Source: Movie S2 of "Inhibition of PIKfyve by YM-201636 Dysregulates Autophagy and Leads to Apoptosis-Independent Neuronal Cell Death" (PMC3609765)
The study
PIKfyve makes the lipid PtdIns(3,5)P2, which regulates membrane traffic inside cells. The authors block the kinase with the drug YM-201636 in primary mouse hippocampal neurons and examine what this does to the cells, using live imaging, electron microscopy, immunofluorescence and blotting.

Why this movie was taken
It is the drug-treated recording; a separate movie shows the control with solvent (DMSO) only. Neurons from embryonic day 18 C57BL/6 mice were grown for 2 days with brain-derived neurotrophic factor in a 24-well plate, then filmed at 37°C and 5% CO2. YM-201636 (1 µM) was added at 0 min, immediately after frame 1, so only the first frame is before the drug. Single panel, phase contrast, no fluorescent marker. The cultures also contain a small population of glial cells, mostly astrocytes. One image every 10 min over 48 h; the printed clock runs from 0 to 2870 min. No scale is given.

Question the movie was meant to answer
Do the cell bodies, neurites and survival of hippocampal neurons change during two days with the PIKfyve inhibitor, and if so, how and when?

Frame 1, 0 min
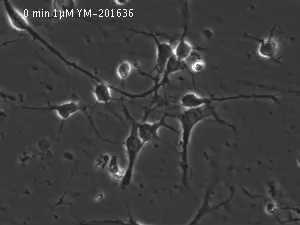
These are embryonic hippocampal neurons two days after plating, an age at which such cells are usually extending and sorting their neurites into a future axon and dendrites, supported here by BDNF. That growth depends on membrane traffic: vesicles carry new membrane outward, while endosomes and lysosomes take up, sort, degrade and recycle it. PIKfyve makes PtdIns(3,5)P2 on those endolysosomal membranes, and in other cell types losing it stops the compartments from shrinking by fission and losing ions and water, so they swell into vacuoles. YM-201636 is about to block the kinase, testing whether neurons can keep their cell bodies, neurites and lives without it.

Before the drug, most neurons look healthy. Their compact somata have intact, refractile edges and no obvious large vacuoles, and they send out tapering neurites, some several cell-body lengths long, that meet in a loose central network. The broader, flatter cells with wide processes below it are possibly astrocytes, though phase contrast alone cannot identify them. The culture is not free of loss: a small, rounded, highly refractile cell beside the upper cluster and granular clumps nearby are probably dying cells and debris from plating, so this damage predates the inhibitor.

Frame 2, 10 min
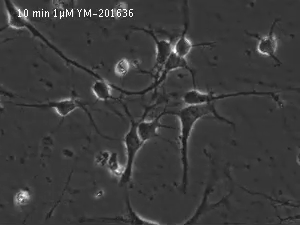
Ten minutes into PIKfyve inhibition, the attached neurons keep their somata and neurites, and no large vacuoles are visible in them. In other cell types, vacuoles usually take tens of minutes to hours to become obvious after this kinase is blocked, because PtdIns(3,5)P2 must first fall and the endolysosomes must then swell. Early swelling too small for phase contrast to resolve remains possible.

The neurites are still motile: the upper-cluster neuron now has a distinct process pointing away from its neighbours, and the long horizontal neurite ends in a more spread, irregular tip, probably an active growth cone.

The refractile rounded cell beside that cluster is gone, as is a small soma toward the lower right, while a bright granular body has appeared elsewhere. Adding the drug probably washed loosely attached cells and debris around, so these losses are poor evidence of toxicity. The small rounded cell left of the cluster looks more coarsely textured inside, but focus could contribute.

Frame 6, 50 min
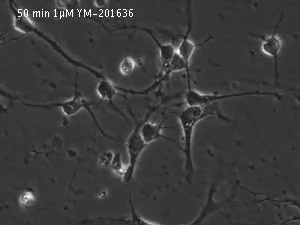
The first plausible sign of endolysosomal swelling appears in the broad cell beneath the long horizontal neurite. Its smooth cell body has turned granular, with small refractile spots visible from 30 min and still there at 50 min, clustered in the soma and along the start of its main process. Falling PtdIns(3,5)P2 would enlarge endosomes and lysosomes, which crowd in the soma, in about this time. Focus or ordinary organelle movement could also contribute, and this cell may be an astrocyte. Its main process also shortens slightly. Similar spots are emerging at the base of the upper cluster, but most neuronal somata lack obvious vacuoles.

Neurite growth has not stopped. The isolated neuron at the upper right extends its lower process well past its former tip, an upper-cluster neurite reaches farther left, and the left-hand neuron now has an upward process. Membrane delivery therefore probably still works. A thin process at the lower left has largely withdrawn, but no attached neuron is visibly lost.

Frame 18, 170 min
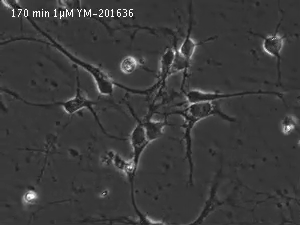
Two to three hours into PIKfyve inhibition, these neurons still remodel their processes, so enough membrane delivery and cytoskeletal function remains for short-term growth. The left-hand neuron's lower neurite, whose fine end already came close to the lower central pair before the drug, thickens and is drawn clearly up to it by 170 min. The pair's smaller member makes a thicker apparent contact with the broad cell by about 90 min. Its elongated partner loses its blunt lower end by 110 min and appears joined by a thin process to the cell below, though phase contrast cannot show whether synapses form.

The neuron on the thick upper-left process changes from a compact to a tapered soma from about 130 min and loses fine lower neurites, perhaps because tension or migration pulls it along that process.

Swelling remains uncertain. The broad cell's refractile spots are prominent around 90–110 min but fewer by 170 min, weakening my earlier reading of progressive endolysosomal enlargement; moving organelles or focus could explain them. Small bright spots appear at the upper-right neuron's soma edge, but no clear large vacuoles or death of an attached neuron are visible.

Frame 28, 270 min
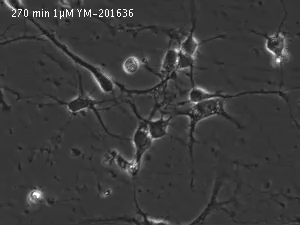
Endolysosomal swelling becomes more plausible in the broad cell beneath the horizontal neurite. Its refractile spots multiply from about 220 min and by 270 min surround the nucleus and enter the base of its process. My 170 min doubts now look too strong, though phase contrast cannot identify the organelles and the cell may be an astrocyte. No neuronal soma shows unmistakable large vacuoles.

Neurites now both grow and withdraw. The horizontal neurite sends a thin new extension past its former tip, so membrane can still be added there. Meanwhile, the left-hand neuron's long leftward neurite loses continuity, and the elongated central neuron's lower process thins to a thread. Such pruning is also common in untreated young neurons, so it cannot be pinned on the drug.

A granular, refractile cell moves from the horizontal neurite's tip, along the upper-right neuron's lower process, to its soma by 270 min. It is possibly a migrating microglial cell, and its brightness there should not be read as neuronal vacuoles.

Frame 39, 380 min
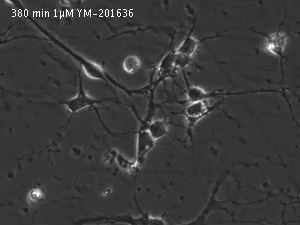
The broad cell beneath the horizontal neurite abruptly pulls in. Its side process thins by 360 min, and by 380 min its flat body has contracted around the nucleus, leaving thread-like processes and a crowded ring of refractile granules. Contractility or lost adhesion could produce this within 20 min. Drug stress is possible, but so is rounding before division if this is a glial cell. Contraction also packs existing organelles together, so the brighter ring does not prove further endolysosomal swelling.

The neuron on the thick upper-left process moves its soma back along it, mostly between 290 and 320 min, while a process stays connected toward the cluster. This supports my earlier migration guess. A thicker process also bridges the central pair and upper cluster, so motility and remodelling persist under the inhibitor.

The upper-right neuron's soma looks coarsely granular from 310 min, but the refractile cell lies against or over it, so vacuolation, damage and overlap cannot be separated. Its lower neurite persists.

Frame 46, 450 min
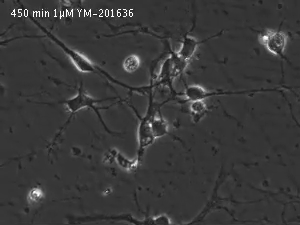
The broad cell beneath the horizontal neurite is probably dying. Its remaining flat body and side processes collapse between 400 and 420 min into a small, granular, rounded body with a stump, and a broken process is stranded nearby. No daughter cells appear, so my earlier suggestion of rounding before division now looks unlikely. Endolysosomal failure may have contributed, but untreated cultures also lose cells. The neuron touching it keeps a smooth soma and its long neurite, so the damage is not uniform.

The upper-right neuron can now be read better: as the refractile cell shifts to its upper side by 450 min, the exposed soma is itself coarsely granular, with rounded profiles inside an intact-looking rim. That favours swollen organelles over simple overlap. Similar rounded profiles appear in the elongated central neuron's lower soma, making neuronal vacuolation plausible, though phase contrast cannot identify the compartments.

The upper-left neuron moves its soma farther back along its process, so motility continues.

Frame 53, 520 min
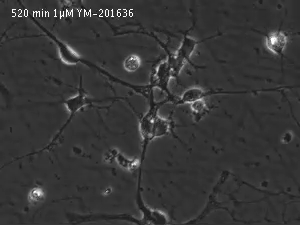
Eight hours or so into PIKfyve inhibition, the neurons are reallocating their neurites, strengthening some while withdrawing others. The left-hand neuron loses its curved lower-right branch, mostly between 470 and 480 min, while its lower-left neurite turns from a ragged stub into a longer, continuous process. Such competition between neurites is common in untreated neurons of this age.

Between 480 and 520 min, the thread between the elongated central neuron and the cell below thickens into a straight cable. Material may be entering it from both cells, and the straightening suggests tension, but contact need not mean a synapse. The upper-left neuron also keeps moving its soma outward, so transport and contractility still work.

Vacuolation in the central pair gains support. Two round refractile compartments, one near its top and one near its base, can be followed from frame to frame throughout this interval, shifting slightly as the somata change shape. Lasting compartments that move with the cell are more likely swollen organelles than a passing focus effect. The refractile cell again covers the upper-right soma, so that soma cannot be judged. The horizontal neuron's soma looks less uniform inside, perhaps early swelling or focus. No further attached neuron clearly dies.

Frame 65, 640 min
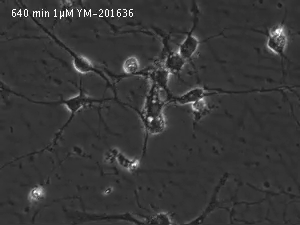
Endolysosomal swelling in the central cluster becomes much more plausible. From about 560 min, small rounded refractile profiles multiply where the upper-left neuron's process joins the cluster, and by 640 min they line the column down through the central pair, whose two somata are hard to separate. Contraction may crowd existing organelles, and a glial cell beneath could carry some of them, but their spread favours vacuolation. The upper-right soma, partly uncovered again, stays coarsely granular within an intact rim.

The cable to the lower cell gives way between 580 and 600 min; the upper stump stays anchored near the debris while the lower cell draws back. Pulling from both ends probably broke it, so it was not a stable connection.

Growth continues alongside this. The upper-left neuron reverses and moves its soma toward the cluster, while a branch of its process meets the left-hand neuron's rightward neurite by about 620 min. That neuron's leftward neurite also becomes continuous again. Vacuolation and neurite remodelling therefore coexist, and no attached neuron clearly dies.

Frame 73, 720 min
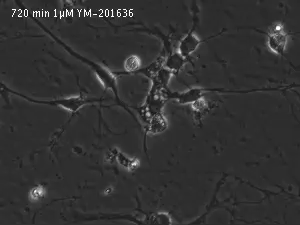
Endolysosomal vacuolation in the central column is now the best reading. From about 670 min, discrete, smooth, round refractile compartments stand out there and persist to 720 min, while smaller ones crowd the process joining the upper cluster. Their persistence argues against passing focus or debris and fits swelling without PtdIns(3,5)P2, although the overlapping cells could include glia. The upper-right soma also stays granular as the refractile cell above it shrinks to a small bright body, so that cell cannot explain the texture.

The upper-left neuron moves its soma steadily toward the cluster, elongating as its leading process thickens toward the lower central pair. Its cytoskeleton therefore still generates traction. The left-hand neuron meanwhile stretches along its thickening leftward neurite, while its lower-left neurite thins and becomes discontinuous, mainly after 680 min, leaving beaded remnants. That looks like selective neurite loss rather than whole-cell death, and cannot yet be assigned to the drug.

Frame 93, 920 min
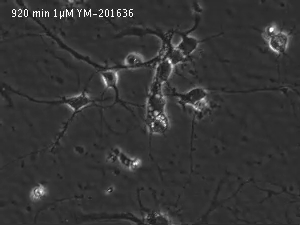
Vacuolation now concentrates at the lower end of the central column. The two large round compartments beside the lower soma join the smaller ones there, mostly between 750 and 820 min, and stay packed inside an intact rim through 920 min. Transport or contraction of the narrowing column could gather them, and some may fuse, so crowding alone does not prove further swelling. Small profiles also reach up the process above the cluster. The cell at the bottom edge becomes granular too, while several upper-cluster somata remain smooth, so sensitivity differs between cells.

Neurites still grow. The left-hand neuron's lower-left neurite is continuous again and reaches beyond its former tip, so my 720 min reading of neurite loss was premature. A thin new process descends from the horizontal neuron or the debris against it.

The upper-left neuron's soma shortens and hangs below the thick process, which now runs straight to the cluster; the soma was probably migrating along another cell's process. Its leading process thins and branches. No attached neuron clearly dies.

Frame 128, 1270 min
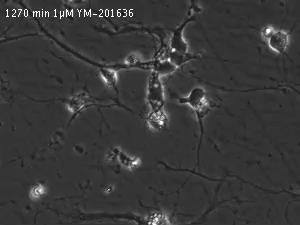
About twenty hours into PIKfyve inhibition, the left-hand neuron becomes the first clear neuronal casualty. Its leftward neurite weakens from about 1100 min and its lower-left neurite fragments by 1210 min while the soma still has a defined outline. By 1270 min the soma is ragged and granular. Degeneration therefore runs from neurites to soma, without conspicuous large vacuoles first. Failed endolysosomal clearance or trophic signalling could contribute, but one death cannot be pinned on the drug.

Vacuoles enlarge and crowd the lower end of the central column, which pinches to a neck above them. Similar round compartments fill the bottom-edge cell, strengthening the swelling interpretation there.

Membrane addition continues elsewhere: the horizontal neuron's descending process thickens, and a long neurite advances from the right after 1150 min and crosses its path. The horizontal neurite bypasses that soma toward the cluster by 1100 min, so my assignment of it to this neuron may have been wrong; detachment and reattachment is another possibility.

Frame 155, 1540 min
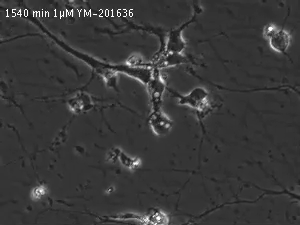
A second neuron degenerates in this interval. The upper-left neuron, still a smooth soma hanging below the thick process at 1270 min, loses its upper and right-hand rim between about 1290 and 1330 min and by 1390 min is a ragged, granular body. It shows no conspicuous large vacuoles first, so overt swelling is not a necessary step to death here, though a single field cannot blame the drug.

The left-hand neuron does not recover. Its ragged soma rounds up around dark and refractile lumps by 1540 min, without regaining a smooth soma or growing neurites, while its lower-left neurite is beaded remnants. That looks like a swelling corpse rather than a vacuolated living cell.

Vacuolated cells, by contrast, still remodel after a day of inhibition. In the central column's lower soma, crowded vacuoles give way after 1450 min to fewer, well-separated round ones as the soma rounds up below a narrowing neck; fusion, dispersal or partial shrinkage could do this. The thick process broadens into a wedge against the column, perhaps a soma moving along it. The horizontal neuron's descending process thins, yet its leftward process reaches the column. The neurite from the right thins along its upper path while its lower branch thickens, suggesting selective stabilisation. The bottom-edge cell's broad process becomes narrow and refractile after 1450 min, probably contracting or losing adhesion.

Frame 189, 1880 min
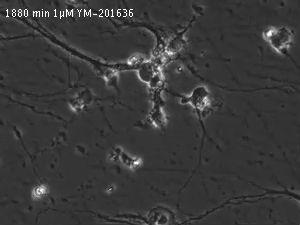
Several cells now collapse, 27 to 31 hours into PIKfyve inhibition. The upper-right neuron, granular inside an intact rim since the first hours, loses that rim between about 1640 and 1700 min and then hardly changes, so it is probably dead. The central column's lower soma keeps its rounded outline and a few large vacuoles until 1770 min, then collapses within 10–20 min and is ragged and granular by 1880 min. Such a sudden loss of shape suggests failure of membrane or cytoskeletal support. Vacuoles come first in both, but that order does not prove they kill the cell.

Vacuolation also reaches the upper cluster: between about 1610 and 1720 min the smaller soma beside the junction acquires a ring of round compartments around its nucleus. Its larger neighbour stays smooth until about 1850 min, then shrinks and turns granular by 1890 min.

Vacuolation does not always end this way. The bottom-edge cell flattens by 1770–1820 min, its bright compartments largely gone and a broad rim restored, so my suspicion of lasting adhesion loss looks wrong; swelling may have partly reversed, though spreading also lowers refractility.

The wedge against the column rounds into a smooth soma, supporting the soma interpretation. Growth also continues: the horizontal neuron's descending process becomes continuous and thicker, and a neurite advances from the left beneath the left-hand neuron.

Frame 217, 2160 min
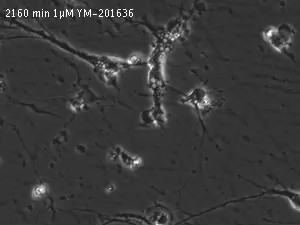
Endolysosomal swelling is now clearest at the junction above the central column and around mid-column, where smooth, round compartments stand out from about 1930 min. They persist and shift as the cells change shape, as expected of organelles inside deformable cytoplasm. The junction extends a rightward process between about 1990 and 2110 min, so a vacuolated cell there still protrudes. The larger upper soma does worse: it stays granular and irregular, then between about 2120 and 2160 min shrinks to a ragged, refractile clump, probably degenerating. The rightward process withdraws at the same time, and the cluster pulls into a narrow, straight column.

The smooth soma beside the column separates into two around 2010–2040 min. One part travels out along the thick process beneath the small refractile cell; the other stays and merges into the column's outline by about 2130 min. Two overlapping somata probably moved apart; division is possible, but no rounding or chromosome separation is visible. The mover leaves only a thread to the column and has reached the collapsed upper-left neuron by 2160 min.

A smooth bulge grows from the collapsed lower soma, and another on the dead-looking upper-right soma; both are possibly blebs from a weakened cortex. The horizontal neuron's descending process loses its distal part after 2110 min. A soma arrives from the right along the stabilised lower neurite, so migration continues.

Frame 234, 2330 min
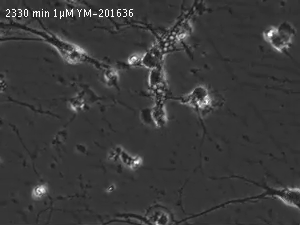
The vacuolated cells in the central column keep changing shape, and swollen compartments do not stop somata from moving. After about 2220 min two smooth regions, probably neighbouring somata, become distinct in the column, the upper bulging toward the small refractile cell by 2240 min. Round vacuoles stay packed at the junction above and cluster below the lower soma, suggesting that the nuclei exclude them. A process again reaches rightward from the junction by 2330 min.

The soma that left the column keeps migrating outward along the thick process, passing over the collapsed upper-left neuron, whose small, rounded remnant is uncovered again behind it. The migrating soma already contains small round refractile profiles by about 2200–2240 min, so vacuolation there is plausible while its traction still works. It trails a thinning, granular process toward the column.

Elsewhere, the right-hand neuron moves inward and lengthens its upper branch, and the neurite beneath the left-hand neuron stays in place with little net growth. The bulges on the lower and upper-right somata persist, unlike blebs that normally retract within minutes, favouring lasting cortical failure.

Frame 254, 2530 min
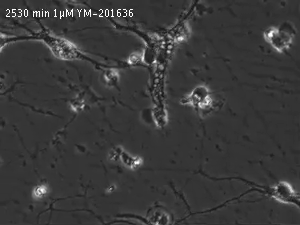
The central column's swollen compartments appear to shift as a soma moves past them. Between about 2460 and 2500 min the lower smooth region, probably a nucleus, slides up beside the upper one, and round vacuoles then stand almost in single file in the narrow cytoplasm behind it. The vacuoles look more distinct partly because they are rearranged, so this need not mean further swelling.

The migrating upper-left soma stops around 2430–2470 min and by 2510–2530 min has begun to move back toward the column. Its refractile profiles, few at 2330 min, multiply from about 2370 min until they fill it, which strengthens the case for vacuolation. The reversal shows that filling with vacuoles has not frozen its cytoskeleton. The process between it and the column thickens into a continuous link, so my reading of a thinning trailing process was premature.

The horizontal neuron is probably degenerating: its descending process fades from about 2400 min, and its link to the column breaks by 2530 min, leaving a stub on a ragged soma. By contrast, the right-hand neuron moves its soma inward, lengthens its upper branch and shows no obvious large vacuoles, so growth and neurite loss still coexist.

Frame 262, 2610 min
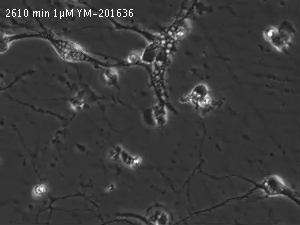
The right-hand neuron keeps migrating inward, but it may now be starting to vacuolate. From about 2560 min small refractile profiles appear where its neurites leave the soma, and one bright profile persists there to 2610 min; endolysosomal swelling is plausible, though a membrane fold or adherent debris could look similar. The soma advances up to the fork of its two neurites, as expected if it is pulled along its leading process. The upper neurite thins, while a fine branch runs down from its tip region after about 2570 min, so remodelling continues.

The vacuolated column also still makes processes. A dark, tapered one emerges beside the collapsed lower soma around 2570 min and persists, so cytoskeletal protrusion survives despite packed vacuoles. Those compartments gather more at the upper junction, probably carried or squeezed there as the cell shifts.

The upper-left soma continues back toward the column, and its rounded profiles remain visible, supporting vacuolation there. No further soma clearly collapses.

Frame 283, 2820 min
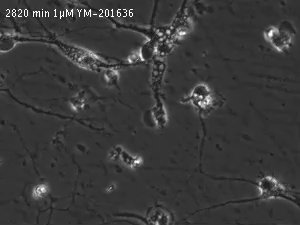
Nearly two days into PIKfyve inhibition, vacuolation persists and looks coarser. Distinct round compartments, some larger than before, occupy mid-column from about 2720 min, and bigger ones stand out at the upper junction by 2820 min. Fusion or further swelling could produce this, though movement of the smooth, probably nuclear region also redistributes them. The right-hand neuron's soma is becoming granular too: from about 2660 min refractile profiles multiply around its nucleus and fill the cytoplasm below it, making endolysosomal swelling there more likely than a single fold or speck of debris.

Vacuolated cells still remodel. The dark process beside the collapsed lower soma is gone by 2640 min, so it was transient, while a process runs upward from the junction by 2750 min. The granular upper-left soma moves toward the column, and another smooth soma slides in behind it.

Selective neurite growth also continues. The neurite beneath the left-hand neuron thickens and advances as its upper branch thins. The right-hand neuron's upper neurite loses its downward branch and becomes continuous with a thickening thread to the ragged horizontal soma. The right-hand neuron may therefore be supplying that thread, so its regrowth need not mean the horizontal neuron is recovering.

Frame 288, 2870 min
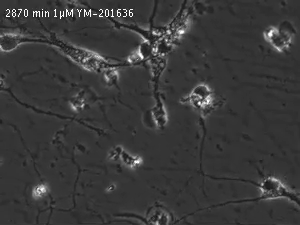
At two days of PIKfyve inhibition, the vacuolated cells still move swollen compartments around. In mid-column, the large round vacuoles shift up toward the junction between 2820 and 2850 min while the cytoplasm below narrows to a neck. They look smaller and more crowded by 2870 min, probably through packing or partial shrinkage; the coarsening I noted at 2820 min is therefore not a steady trend. The junction and upper-left soma stay vacuolated.

Neurites remain active elsewhere. The right-hand neuron's lower neurite nears the bottom-edge cell, and its upper one puts out a faint downward branch from about 2850 min. Its nucleus is smooth, but refractile profiles still crowd the cytoplasm beside and below it, so vacuolation there remains plausible even as it extends neurites. The neurite beneath the left-hand neuron has a blunter tip, suggesting its advance has paused.

Over the two days, vacuolation emerged over hours and varied between cells, and some somata and neurites degenerated while others grew. In the DMSO movie, somata do not pack with round compartments and the clearly separate neurons keep outlined somata to 2870 min, so both changes are probably drug effects, although comparing one field with one field cannot assign any single death.

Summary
PIKfyve makes PtdIns(3,5)P2 on endolysosomes; in other cells, its loss stops them shrinking and they swell. At 0 min these neurons had compact somata and growing neurites. For the first hours of inhibition, neurites kept extending and pruning. A broad, possibly glial cell became granular and collapsed (360–420 min).

Two round compartments, probably swollen endolysosomes, persisted in the central pair from about 430 min; more multiplied down the column from about 560 min and packed its lower end by 920 min. Degeneration came later. The left-hand neuron's neurites broke down at 1100–1210 min and its soma by 1250–1270 min, without recovery. The upper-left neuron lost its outline at 1290–1390 min, the upper-right soma at 1640–1700 min, and the column's lower soma at 1770–1790 min. The larger upper-cluster soma turned granular by 1890 min and shrank to a refractile clump by 2160 min. The horizontal neuron deteriorated further after 2400 min. Meanwhile, a soma left the column after 2010 min, migrated along the thick process while filling with round profiles, and turned back by 2530 min; the right-hand neuron still extended neurites at 2870 min.

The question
Largely answered for this field. Under the inhibitor, some somata fill with vacuole-like compartments within 9–15 hours, spreading to the upper cluster by 1720 min and the migrating upper-left cell by about 2400 min. Neurites do not stop growing overall, but several original neurons lose theirs. From about 20 hours somata collapse: compare the left-hand, upper-left and upper-right neurons at 920 min with 2160 min. In the DMSO field, bright round profiles stay near 7–10 per frame (debris included), whereas here they rise from about 10 to about 20; DMSO somata do not pack with vacuoles, the clearly separate neurons persist to 2870 min and the neurite network thickens, although one clumped cell rounds up late. Vacuolation and excess loss are therefore probably drug effects. One field each, one pre-drug frame and overlapping cells limit counting, and phase contrast cannot identify the compartments or separate neurons from glia. YM-201636 at 1 µM also blocks the lysosomal channel TPC2 directly (PMC9308409), so not every effect need come through lost PtdIns(3,5)P2.

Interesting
1. Vacuolated cells stay motile: the column keeps changing shape, and the granular migrating soma moves away from it and back (2010–2870 min). Swelling may spare cytoskeletal traction, or these may be hardy glia or progenitors. Motility is clear; identity is not. Test: film LAMP1 with neuronal and astrocyte reporters.

2. Vacuoles and death come apart. The left-hand and upper-left neurons collapse without conspicuous earlier vacuoles (1250–1390 min), while the bottom-edge cell fills with them and then flattens with most gone (1070–1820 min). Failed trophic signalling or endosome transport could kill independently of swelling; confidence is low, with three cells. Test: track TrkB endosomes, and suppress vacuolation with bafilomycin, which works in cancer cells with PIKfyve inhibited (PMC10803372), checking its own toxicity, to see whether neurites survive.

3. Smooth bulges grow on the upper-right and lower-column somata only after they have collapsed, are present by 2160 min and persist to 2870 min. They suggest lasting membrane or cortical failure, perhaps lytic death; persistence is clear, mechanism speculative. Test: image propidium iodide and a caspase reporter, in drug and DMSO, with and without a caspase inhibitor.

